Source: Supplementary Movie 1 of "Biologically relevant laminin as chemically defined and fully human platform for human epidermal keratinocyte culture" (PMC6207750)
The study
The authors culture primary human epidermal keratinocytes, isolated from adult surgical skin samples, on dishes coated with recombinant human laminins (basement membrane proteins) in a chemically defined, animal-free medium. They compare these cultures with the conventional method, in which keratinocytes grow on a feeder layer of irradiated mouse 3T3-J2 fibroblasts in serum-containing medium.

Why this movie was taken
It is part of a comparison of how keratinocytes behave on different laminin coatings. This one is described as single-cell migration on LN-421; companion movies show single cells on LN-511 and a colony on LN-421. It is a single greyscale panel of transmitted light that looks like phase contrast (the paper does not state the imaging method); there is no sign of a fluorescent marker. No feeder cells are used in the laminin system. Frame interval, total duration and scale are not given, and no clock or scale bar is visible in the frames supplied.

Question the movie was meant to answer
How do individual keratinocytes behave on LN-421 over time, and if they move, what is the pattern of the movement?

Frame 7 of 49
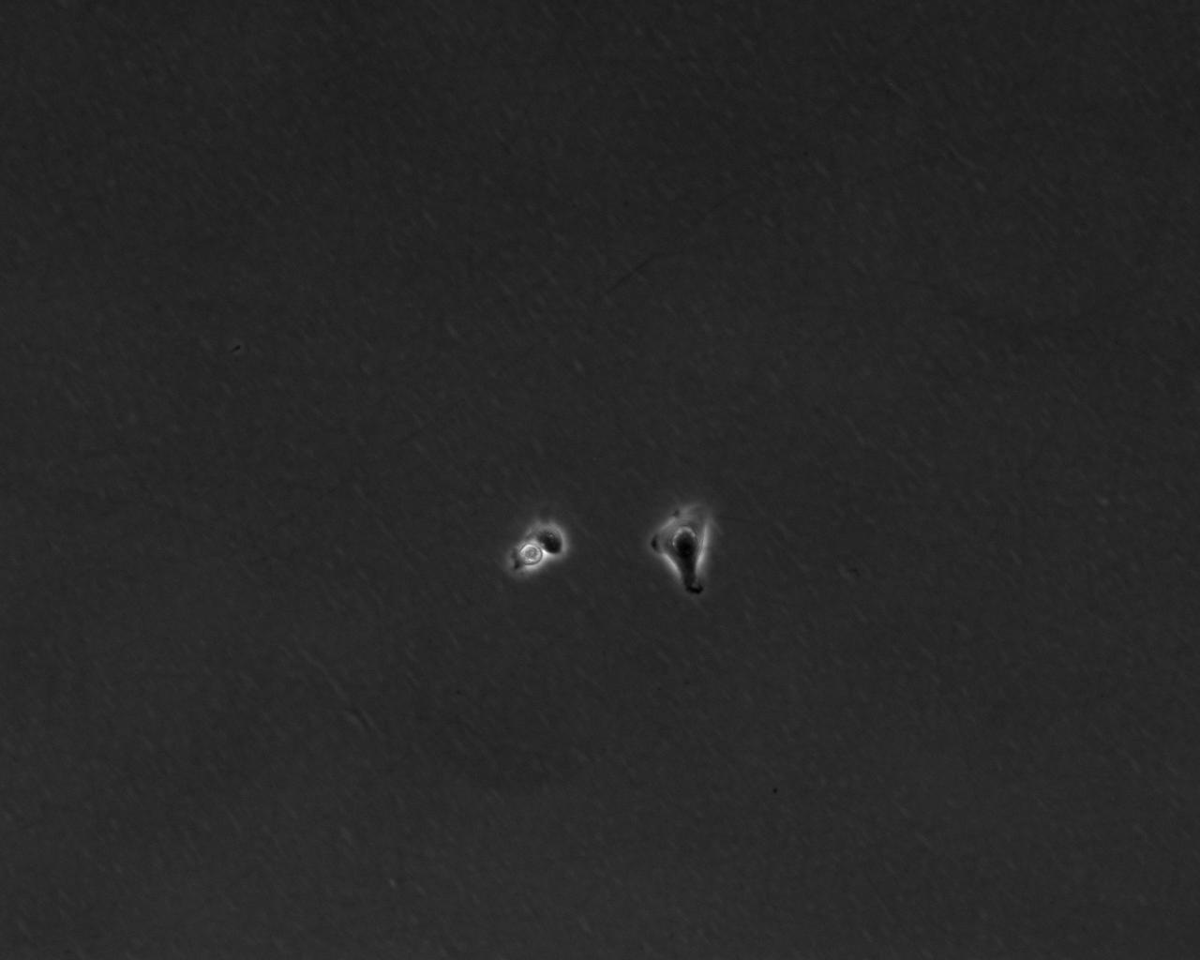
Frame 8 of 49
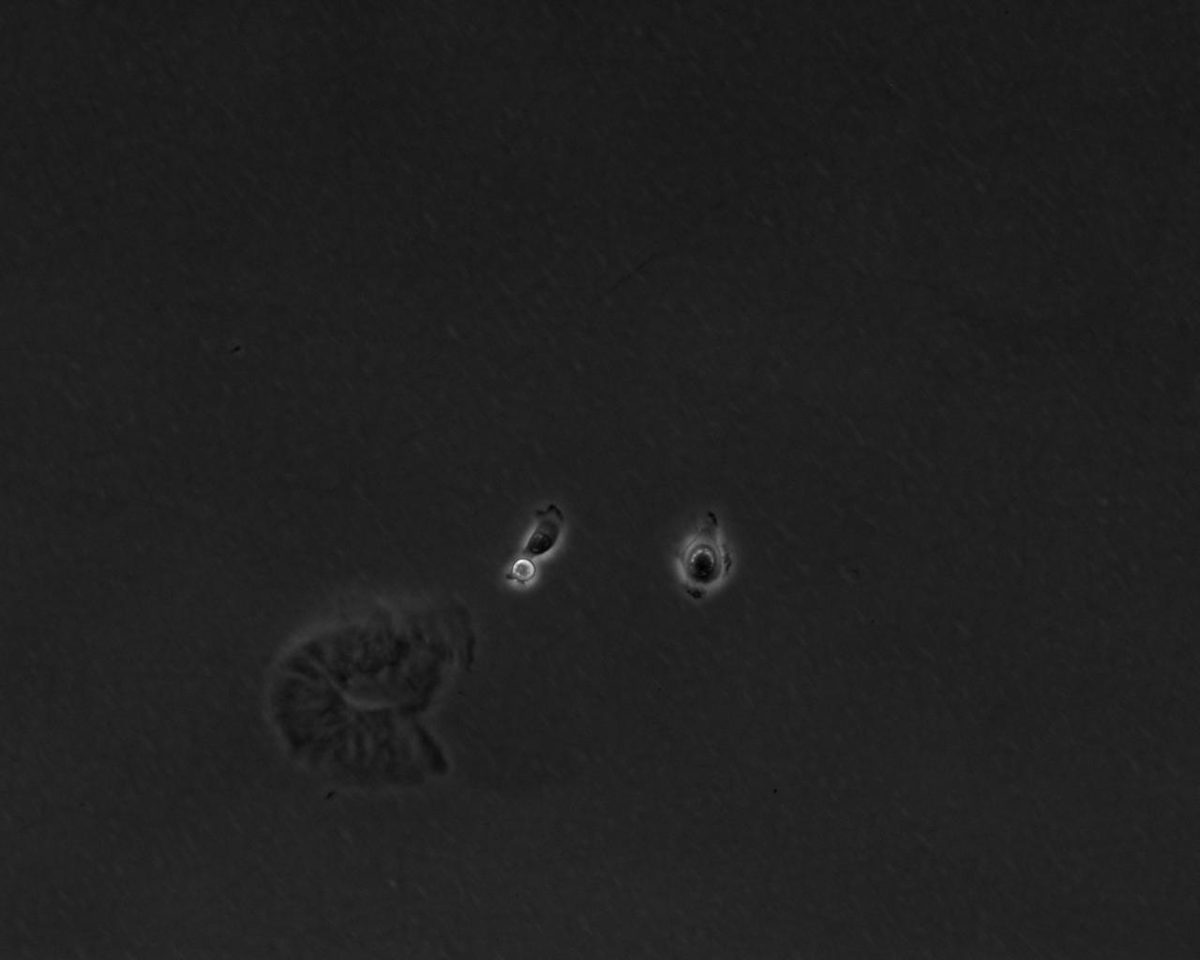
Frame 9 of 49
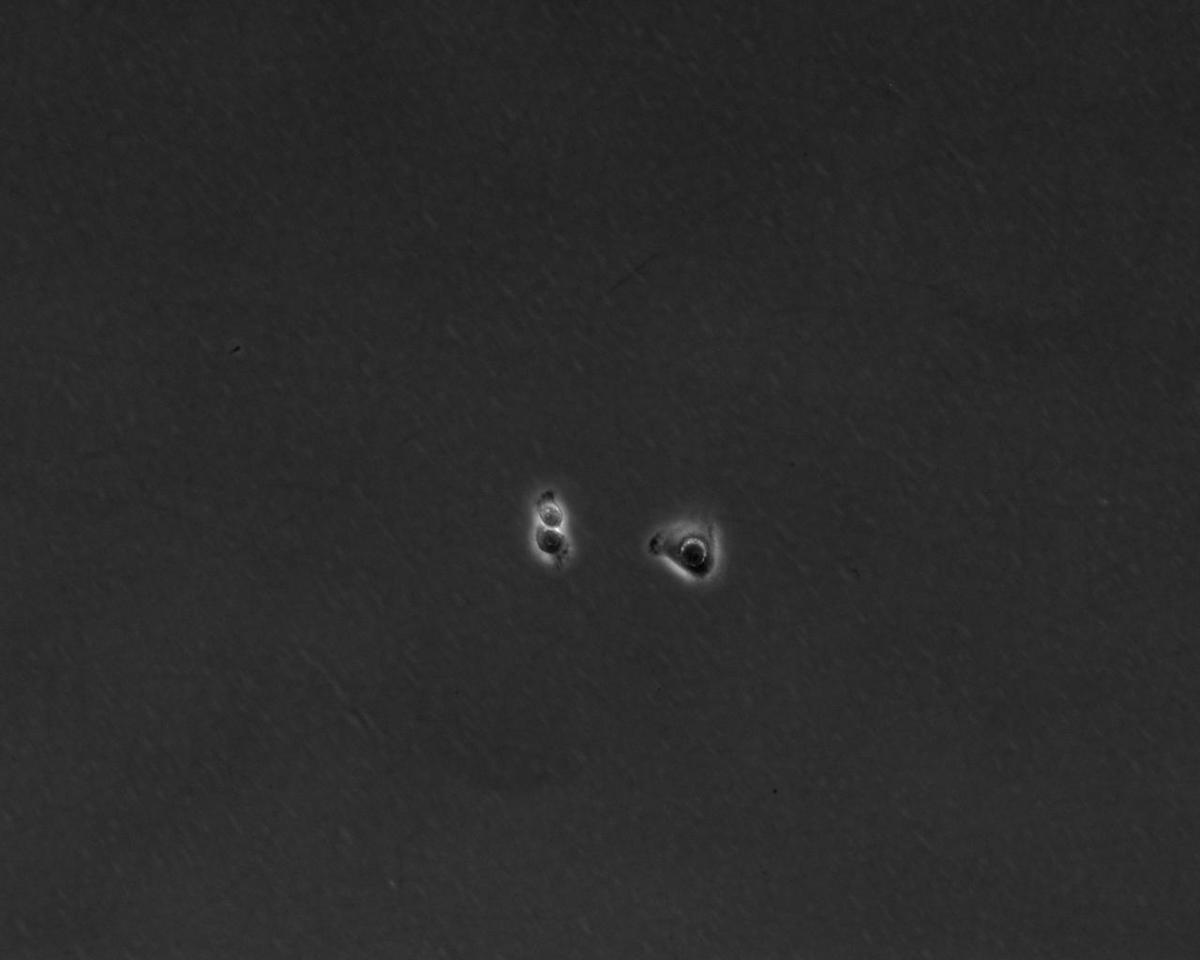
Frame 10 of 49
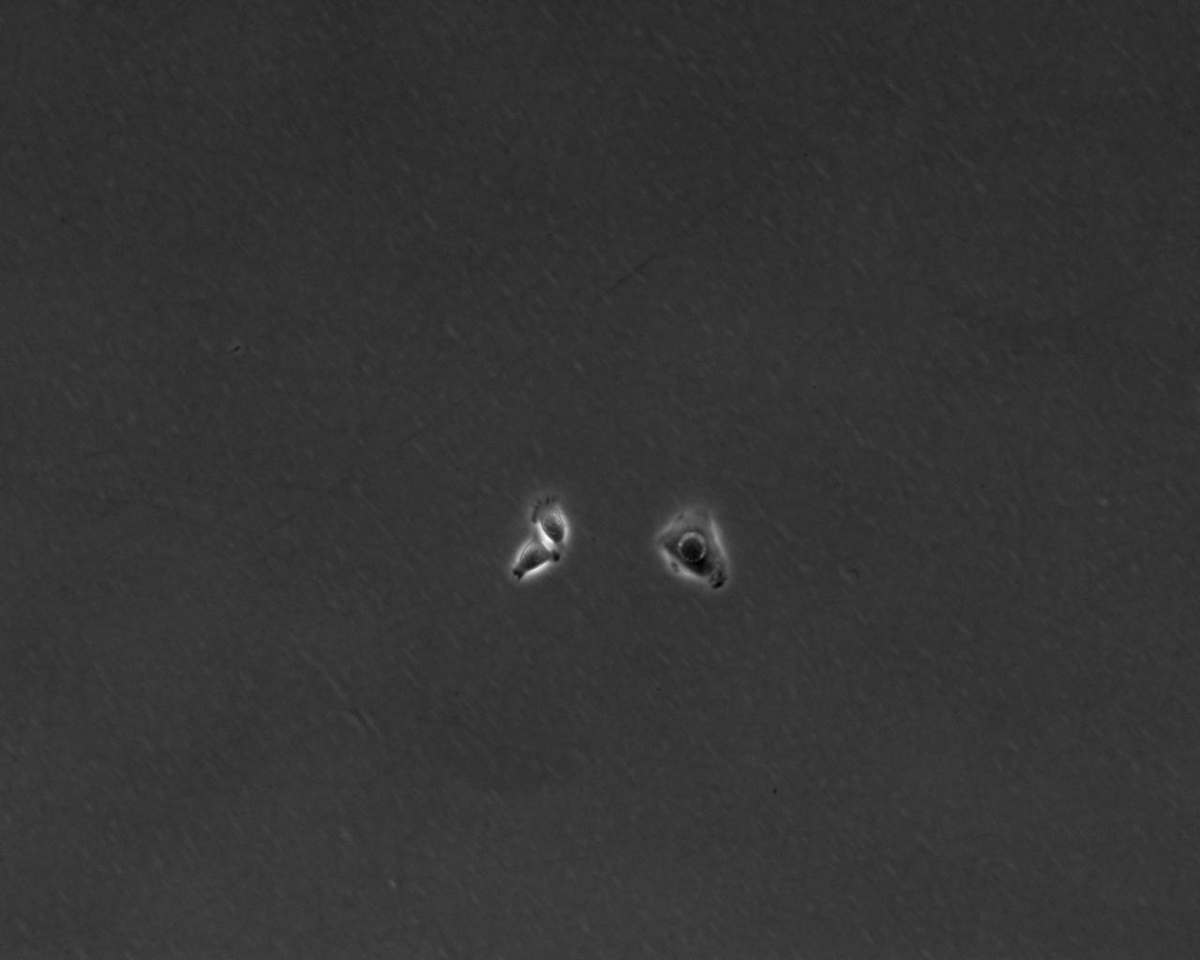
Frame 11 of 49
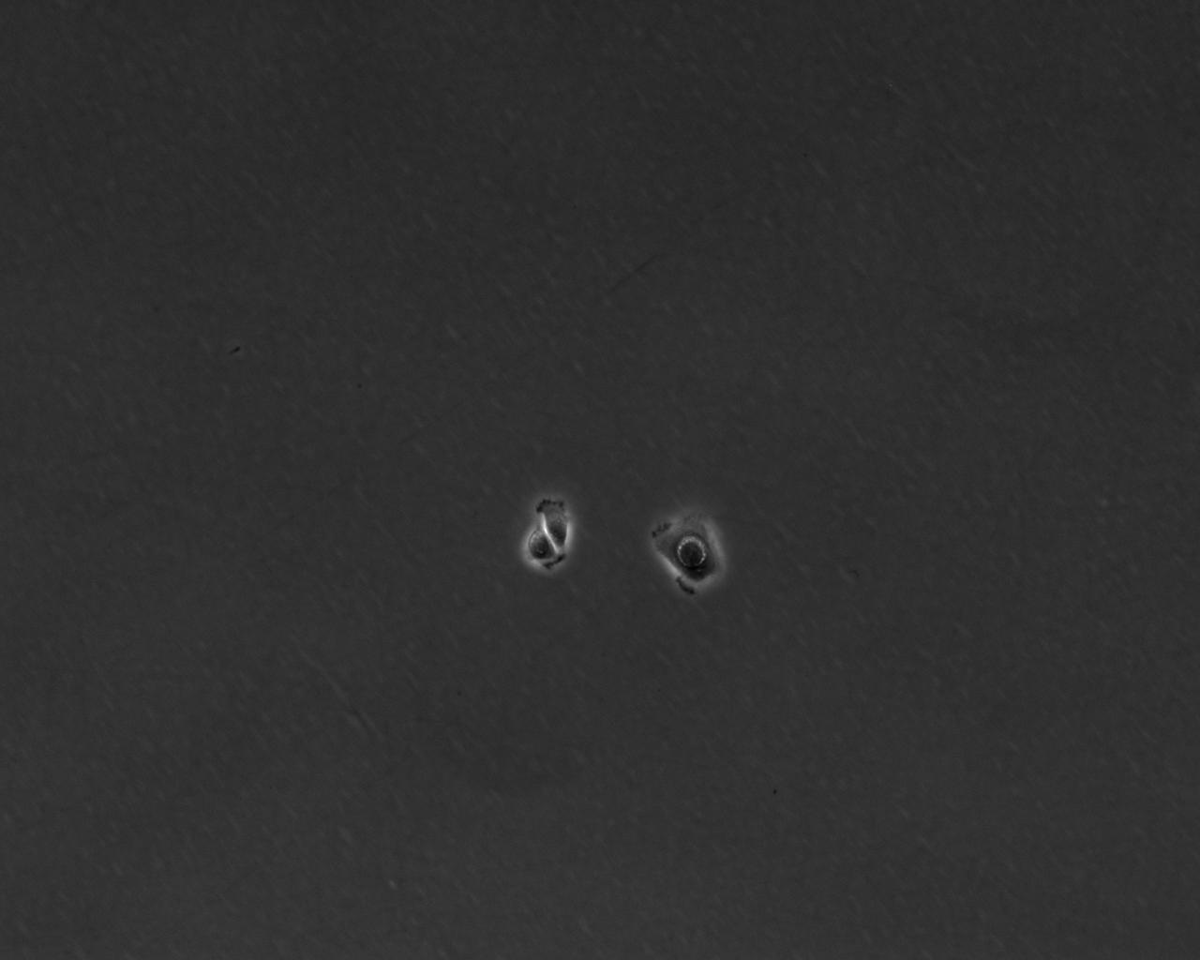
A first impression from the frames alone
Joined sisters may rotate about a shared centre, undersampled by the frame interval. Seen: from cleavage on, the contact axis of the pair swings repeatedly while the pair as a whole hardly travels. Ruffles recur near the ends of the shared boundary (frames 11, 13, 16, 20). The boundary is often oblique or curved rather than straight (frames 11, 13, 19). In frame 11 one sister's fan and a ruffle at the pair's other end sit at opposite ends of the oblique contact, which would apply a turning force. Known: paired human keratinocytes have been reported to rotate as their main motion (from the title cited in my summary). Inference: much of the apparently random folding and unfolding could be one continuous rotation sampled too sparsely. If so, motility on LN-421 is converted into spin instead of suppressed.

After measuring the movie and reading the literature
Sister skin cells turn; true spin is unproven
In one movie, both of the two sister pairs of human skin cells on laminin-421 stayed joined and in place while the line between the sisters changed direction at most frames, but the frames are too far apart to tell steady spinning (which the paper claims) from rocking or random reshuffling.

The tests that would prove rotation either could not be run or gave nothing. Sisters cannot be told apart, the frame interval is unknown, and neither direction nor persistence of turning was detected. What follows concerns two sister pairs in one movie.

On LN-421 a keratinocyte rounds up at frame 4, divides, and its daughters stay joined. I marked both cell bodies frame by frame. Over frames 5-20 the line joining them changes by a median of 33 degrees per frame, with quiet spells; through frame 40 the median is 49, and in the neighbouring pair 61. The pairs scarcely travel: after removing stage drift, net movement is 13.7 px in frames 5-20, 1.7 px through frame 40, and 5.6 px for the other pair. The description is therefore right for 2 of 2 pairs.

Rotation is another matter. Angle steps do not cluster significantly in any series (p=0.24, 0.52, 0.06), and successive steps do not share direction more than in shuffled order. Steady one-way turning at 20-40 degrees per frame would have been seen. Faster variable turning, near 300 degrees per frame, would almost always be missed, and slow turning that reverses would be missed more often than not. Random axes and fast rotation give the same statistics. Undersampling is plausible: one lineage rounds again after 37 frames, suggesting perhaps half an hour per frame (inference).

The proposed torque is visible in frame 11, but over both pairs the two cells' edge signals agree in only 14 of 28 scorable frames, chance level for a crude measure. Conversion of motility into spin is untested and not needed: the one usable single cell was already confined, 8.7 px net in frames 1-16.

LN-511 differs in the movie available. In six tracks, cells move about 63-134 px per frame, nearly straight (net/path 0.98-1.00, a check, omitting one two-point track). The one sister pair comes apart within about a frame; separation dips from 125 to 82 px, then reaches 257. Against a simple contrast, one rounded cell there never moves from about (977, 73); whether it is healthy is unknown. One movie per coating cannot show a laminin effect.

The source paper already states circular/rotational motion on LN-421, citing this movie, and a reviewer repeats it. Figs 1 and 2, which I viewed, show no motion. A 2015 title reports rotation of paired keratinocytes (not opened). The idea is known. What remains is a caution: this file shows confinement and reorientation, not persistent rotation. Labelled nuclei imaged every few minutes would decide.

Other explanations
(1) Reorientation without sustained direction (rocking, reversals, protrusion-driven reshuffling): about 0.5. FOR: observed steps match independent random axes (simulated clustering 0.15, median step 45 deg), and sign persistence is null. AGAINST: fast variable rotation (300 deg/frame, SD 100) gives the same 0.15 and 45 deg, so the two cannot be separated. 
(2) Steady one-way rotation slow enough to see at this sampling: about 0.05. Simulated at each series' own length, 20-40 deg/frame would be detected with power 1.00; 90 deg/frame with 35% variability with power 0.77 (left 5-20), 0.99 (left 5-40), 0.96 (right). It was not detected; the right pair sits just under threshold (0.32 vs 0.33, mean -84 deg, where sense is ambiguous). LIMIT: at 300 deg/frame power is only 0.04-0.11, and rotation at 40 deg/frame that reverses at random is detected only 0.34-0.44 of the time, so fast or reversing rotation is not excluded. 
(3) Drift or noise artefact. Stage drift explains much of the apparent travel, but translation cannot change the angle. Rejected for the reorientation. 
(4) Pairing converts motility into spin. Not supported: the 1 usable single cell (right, frames 1-16, before it divides) is already confined, 8.7 px net after drift correction. Confinement in this one cell needed no partner.

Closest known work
Nearest paper opened: PMC6207750, the source. Same movie, same claim of rotational motion. What is left beyond it: axis and drift measurements for 2 pairs, and the caution that they do not establish persistent rotation. PMC6904747 (opened by passages): human keratinocyte colonies on feeders imaged every 5 min, locomotion speed by optical flow; no pair-axis measurement or laminin coating in the passages found. Tate 2015, 'Rotation is the primary motion of paired human epidermal keratinocytes', J Dermatol Sci: NOT opened, not found in PMC, known only as a title cited in PMC6904747. Nanba 2015, 'Cell motion predicts human epidermal stemness', J Cell Biol: NOT opened, title only. PMC9943890: not opened, abstract opening only, collective rotation of freely expanding T84 colonies.

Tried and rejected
Step-clustering test for steady rotation: null in 3 of 3 series, and nearly blind to fast variable rotation. Sign persistence: null in 3 of 3. Opposed-ruffle torque: 14 of 28, crude. Comparison with shuffled order: median steps are not larger or smaller than shuffled. Sister identity by brightness or roundness: judged unreliable. Movie 3 as a finer-sampled check: duplicates and compression. Stage drift as cause: rejected for angles, accepted for much apparent travel. Corrected from my first draft: the earlier power figure used one threshold for n=36; it is now recomputed for each series.

